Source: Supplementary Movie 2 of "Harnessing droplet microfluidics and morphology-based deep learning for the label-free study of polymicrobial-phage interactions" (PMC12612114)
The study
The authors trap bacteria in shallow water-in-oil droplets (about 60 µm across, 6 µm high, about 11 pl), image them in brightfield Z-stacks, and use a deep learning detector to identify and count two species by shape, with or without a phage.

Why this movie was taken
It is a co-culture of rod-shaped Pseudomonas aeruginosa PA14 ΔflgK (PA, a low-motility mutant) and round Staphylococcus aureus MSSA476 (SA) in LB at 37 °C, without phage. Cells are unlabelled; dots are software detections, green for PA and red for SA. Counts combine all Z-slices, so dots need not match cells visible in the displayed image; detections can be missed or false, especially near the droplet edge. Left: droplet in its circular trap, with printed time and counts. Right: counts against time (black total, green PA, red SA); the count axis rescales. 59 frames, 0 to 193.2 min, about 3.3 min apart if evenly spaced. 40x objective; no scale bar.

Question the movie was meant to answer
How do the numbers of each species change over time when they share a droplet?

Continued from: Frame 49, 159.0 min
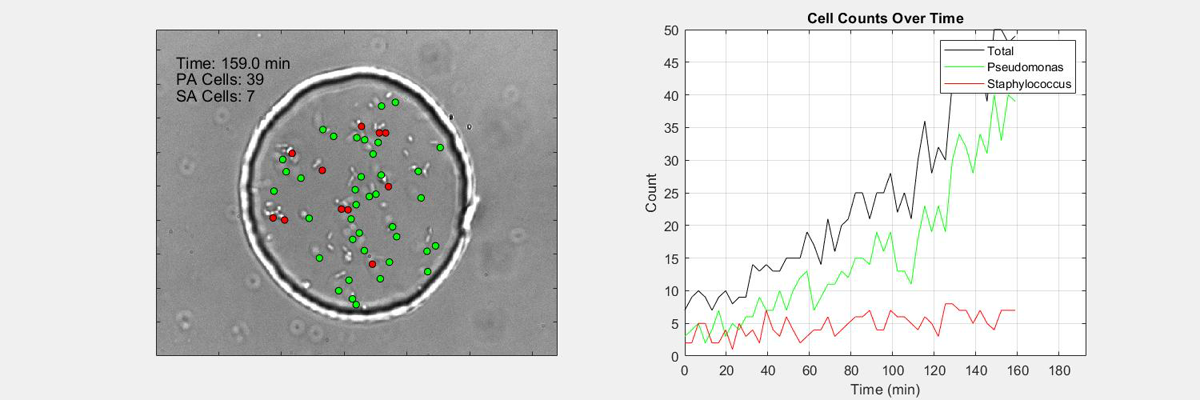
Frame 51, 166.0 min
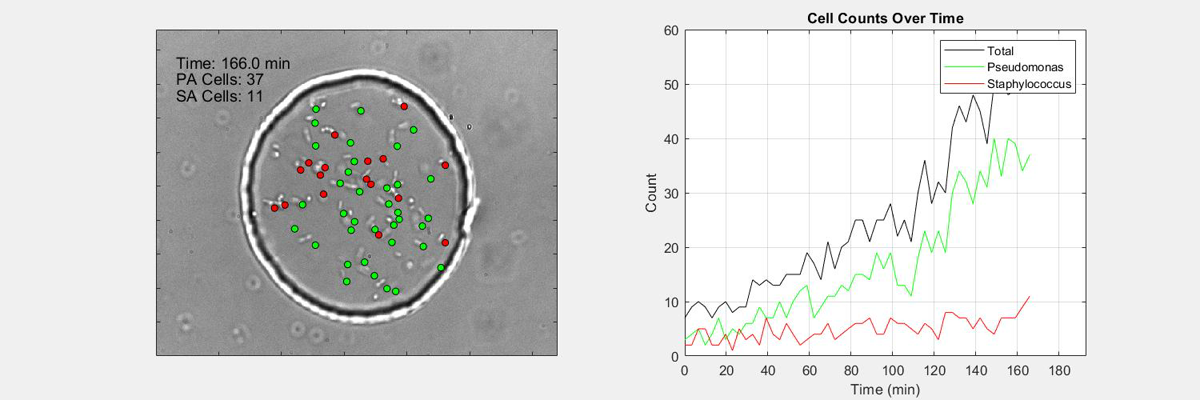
*S. aureus* is probably still increasing, and its count now shows this for the first time. SA climbs from 7 to 9 to 11, above its earlier ceiling of 8. Four new cells from seven in 7 min would be too fast for division alone, so much of the rise must be lobes separately resolved or clusters breaking apart, which exposes cells that had already accumulated inside groups. The marks themselves go from 11 to 9 to 17, with two of the last near the edge and one on the central optical speck. Still, a curved chain of several bright lobes near the top carries only one mark, so cells are also being missed. This argues against effective killing by *P. aeruginosa*, though slowed division remains possible.

*P. aeruginosa* shows no net gain: PA dips from 39 to 34 and returns to 37. A doubling every 40 min from 34 at 132 min would give about 61 now. This strengthens the case for slowing, perhaps from nutrient or oxygen shortage, but many pale rods remain unmarked, notably near the top at 162.4 min. No rod visibly lyses.

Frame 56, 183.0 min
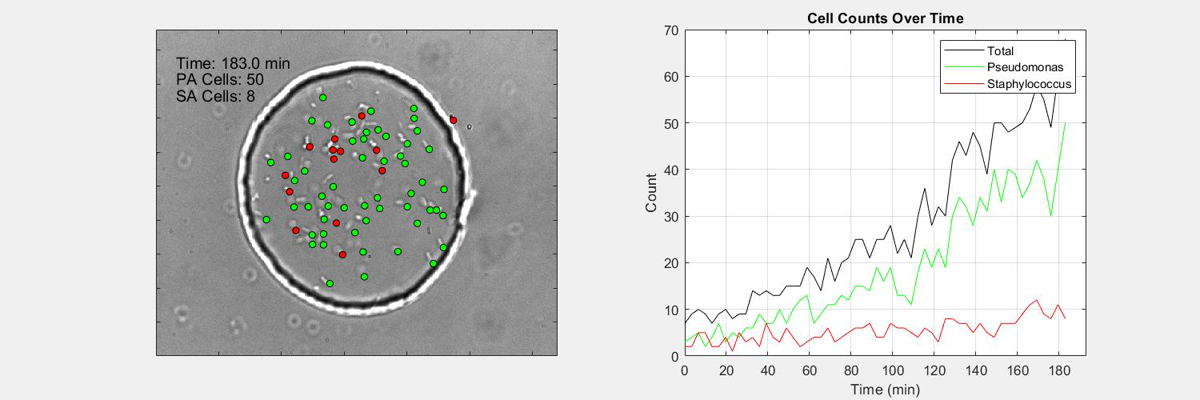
*P. aeruginosa* is still multiplying, so it has not reached stationary phase, and the absence of net gain in my last note was at least partly undercounting. Printed PA runs 37, 42, 38, 30, 40, 50. The drop to 30 coincides with many unmarked pale rods and no visible lysis, and twenty births in the next 7 min would be too many, so most of that jump is recovered cells. The longer rise, from 34 at 132 min to 50 now, is still slower than one doubling per 40 min, which would give about 80. At about 4.5 × 10⁹ PA per ml, limited oxygen or nutrients could contribute, but missed cells remain an alternative.

*S. aureus* has held its recent gain: SA stays at 8–12, averaging near 10, where it averaged about 6 between 100 and 160 min. That supports net growth, although one current mark lies on an optical speck at the trap wall and groups are still counted imperfectly, so the rate is uncertain. Bright, lobed groups persist among dense rods, so *P. aeruginosa* outnumbers *S. aureus* without visibly destroying it.

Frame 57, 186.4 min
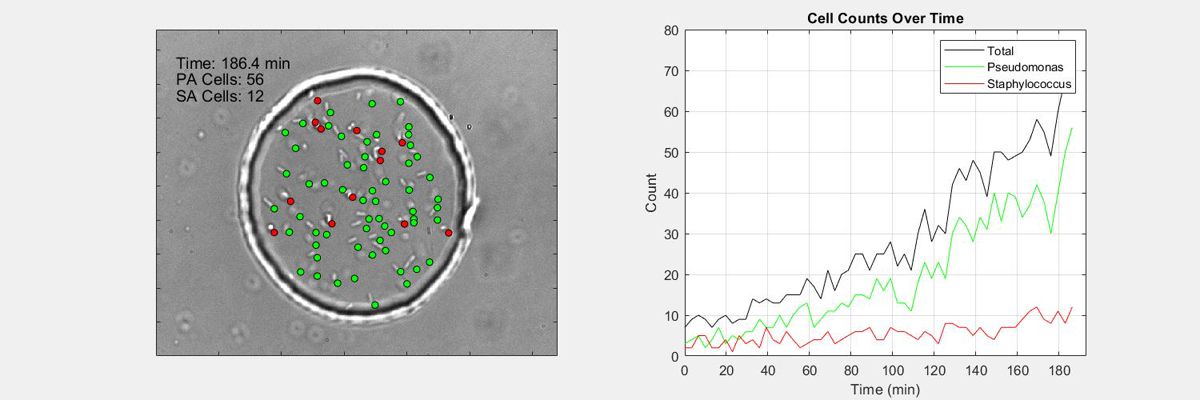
*P. aeruginosa* is still dividing, and its last large rise now looks mostly real, because printed PA holds and climbs from 50 to 56, its highest value. About three births would be expected among 50 cells in 3.3 min at a 40 min doubling time, so the gain of six is probably births plus newly detected cells. Rods now fill most of the droplet, with several close groups near the centre and one side that could be sisters or chance neighbours. Going from 34 to 56 since 132 min still implies roughly 75 min per doubling. Slowing at about 5 × 10⁹ PA per ml is plausible, but pale unmarked rods mean the true rate could be higher.

*S. aureus* returns from 8 to 12, matching its earlier peak, so this is no new growth step, and one mark sits at the edge. Bright groups remain intact and are now more dispersed among the rods, consistent with persistence and continued growth rather than killing.

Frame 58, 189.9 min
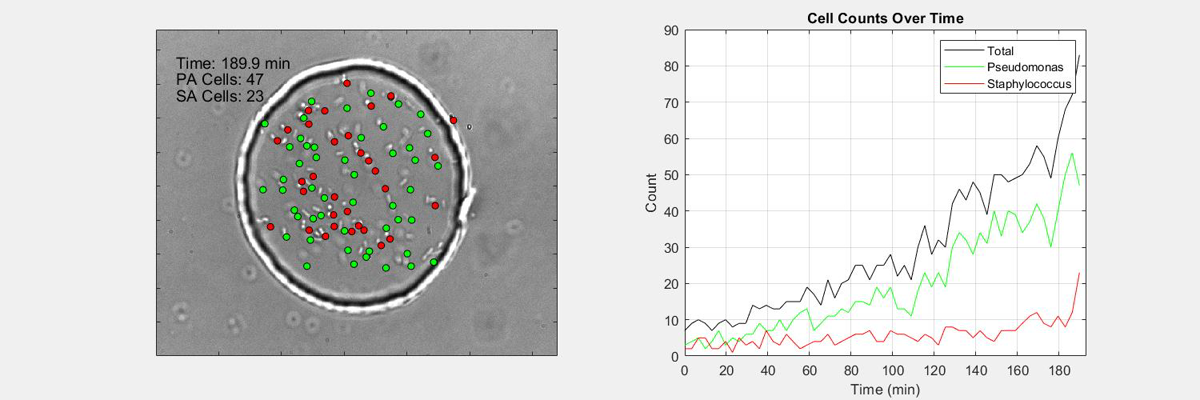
*S. aureus* has probably not doubled in 3.5 min, even though its count leaps from 12 to 23; its generation time in rich medium is usually 25–30 min. More small, bright bodies are now visible as singles and short chains, notably a chain near the centre and groups near the upper edge, so clusters may have loosened and exposed cocci that were counted together before. That would fit growth hidden inside clusters. But about half of the SA marks inside the droplet lie on pale or blurred bodies, and PA falls from 56 to 47 in the same step, so rods tipped on end or blurred by depth are probably being called cocci too. Two of the 32 SA marks, one at the trap wall and one near the centre, lie on optical specks.

*P. aeruginosa* is not visibly dying: no rod lyses, and several rods along the lower edge share a single mark. Total detections rise from about 70 to 83, mixing some births with better detection. One frame cannot establish a *S. aureus* surge.

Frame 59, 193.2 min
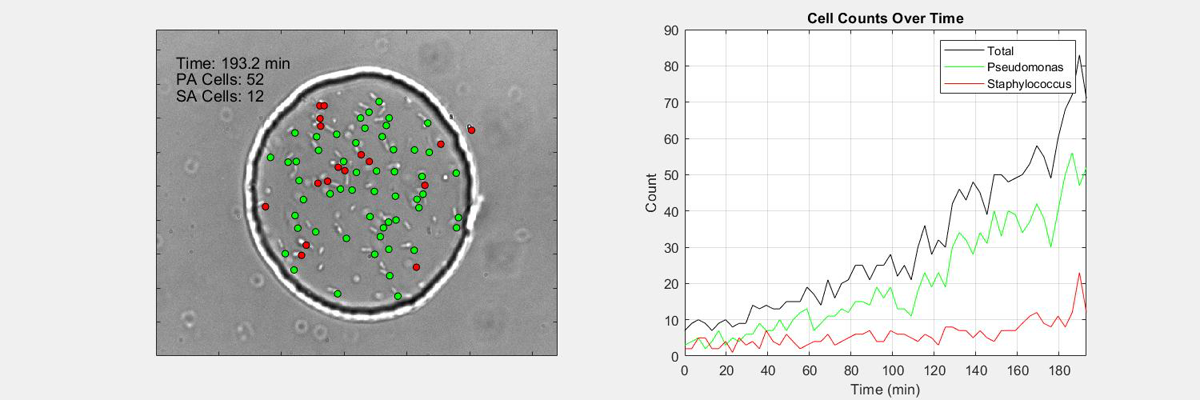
*S. aureus* did not surge. SA falls straight back from 23 to 12, its earlier ceiling, with no lysis visible, so the previous leap was mostly detection error. PA recovers from 47 to 52, and more rods now lie flat and clearly elongated, which supports tipped *P. aeruginosa* having been called cocci and weakens my idea that clusters loosened. At least one remaining SA mark is false, since it sits on a speck outside the droplet, yet a bright round body near one side is unmarked.

Over the whole movie, *P. aeruginosa* goes from about four cells to 52, some 3.7 doublings, or about 50 min each on average. It started nearer 40 min and apparently slowed later, though many rods remain unmarked. *S. aureus* rises from about three detections to roughly twelve, about two doublings; its cells are more numerous than that, because groups of several cocci often carry one or two marks. *P. aeruginosa* ends about four times as numerous by detections. Faster growth and undercounted groups could explain this; inhibition of *S. aureus* division remains possible, but these counts show no killing.

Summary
*P. aeruginosa* rods and *S. aureus* cocci share about 11 pl of LB, so they draw on one supply of nutrients and oxygen and are exposed to each other's secretions. Rods elongate, divide and drift apart, while cocci mostly appear as small lobed groups and short chains, as expected when daughters stay attached. Drift reshuffled cells between frames, so individual lineages could not be followed.

From about four rods, *P. aeruginosa* probably completed a first doubling by 52 min (printed PA 10, averaging about 8) and a second by about 99 min (19). It was near a third at 129 min (30). Detected growth then appeared slower: 34 at 132 min, 37 at 166 min, a peak of 56 at 186 min and 52 at the end. *S. aureus* counts stayed mostly at 2–8 until about 160 min, then mostly at 8–12, but its cells were increasing earlier: about eight lobes were visible around 30 min, about 15 at 68.8 min and close to twenty at 112.2 min. Its spike to 23 at 190 min reversed by 193 min and was mainly detection error. Neither species visibly lysed. A few SA marks, including a recurring central one, lie on specks in the optics and are not cells.

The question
The movie answers it partly. *P. aeruginosa* clearly increases, from about four detected cells to 52, and comes to outnumber *S. aureus* roughly four to one by detections; the frames at 0, 52.1, 112.2, 166.0 and 193.2 min show this. *S. aureus* also increases, from about three detections to about twelve. The groups at 68.8 and 112.2 min show that it was growing while its count barely moved. Its exact growth is unclear because grouped cocci are undercounted and some rods are probably called cocci. Jumps such as 12 to 23 and back (186.4–193.2 min) are too fast for births and deaths. One droplet without single-species controls cannot show whether either species changed the other's growth. In the paper's phage-treated co-culture (Movie S4), where *P. aeruginosa* stayed near 3–12 cells, the *S. aureus* count doubled about every 107 min over the same time. Here it doubled about every 98 min with the 190 min spike left out. Dense *P. aeruginosa* therefore had no obvious effect on the *S. aureus* count, although phage and starting numbers also differ.

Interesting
*P. aeruginosa* seems to slow: counts fit about 39 min per doubling up to 100 min (33–47) and about 92 min after 132 min (64–159). Oxygen or nutrients may be running short near 5 × 10⁹ cells per ml. Confidence is low to moderate. The share of visible bodies left unmarked did not rise late, which argues against simple misses, but cells stacked in depth could still be hidden. Counting fluorescent cells while varying oxygen supply and starting density would test this.

*S. aureus* groups remain bright and intact among dense rods. In other co-cultures *P. aeruginosa* siderophores and HQNO are needed for robust killing, with losses measured after 8–19 h (PMC5362032), so about 3 h may be too short; hydrophobic HQNO may also escape into the oil. I am fairly sure that lysis is not visible: when phage lyses rods in Movie S3, the count falls from about 50 to about 5 and only small remnants remain, which is unlike anything here. I am unsure about viability or inhibited division. *S. aureus*-only droplets, *P. aeruginosa* inhibitor mutants, a membrane-integrity dye and HQNO measurements would separate these.

*S. aureus* groups often have three to five lobes, at most six or seven, yet never become one large cluster. Similar small groups form in Movie S4 with few rods present, so dense *P. aeruginosa* is probably not needed to keep them small. Daughters may separate after a few divisions; collisions also build and break groups. Confidence is low to moderate. Fluorescent *S. aureus* imaged in 3D every few seconds could distinguish division, collision and separation.

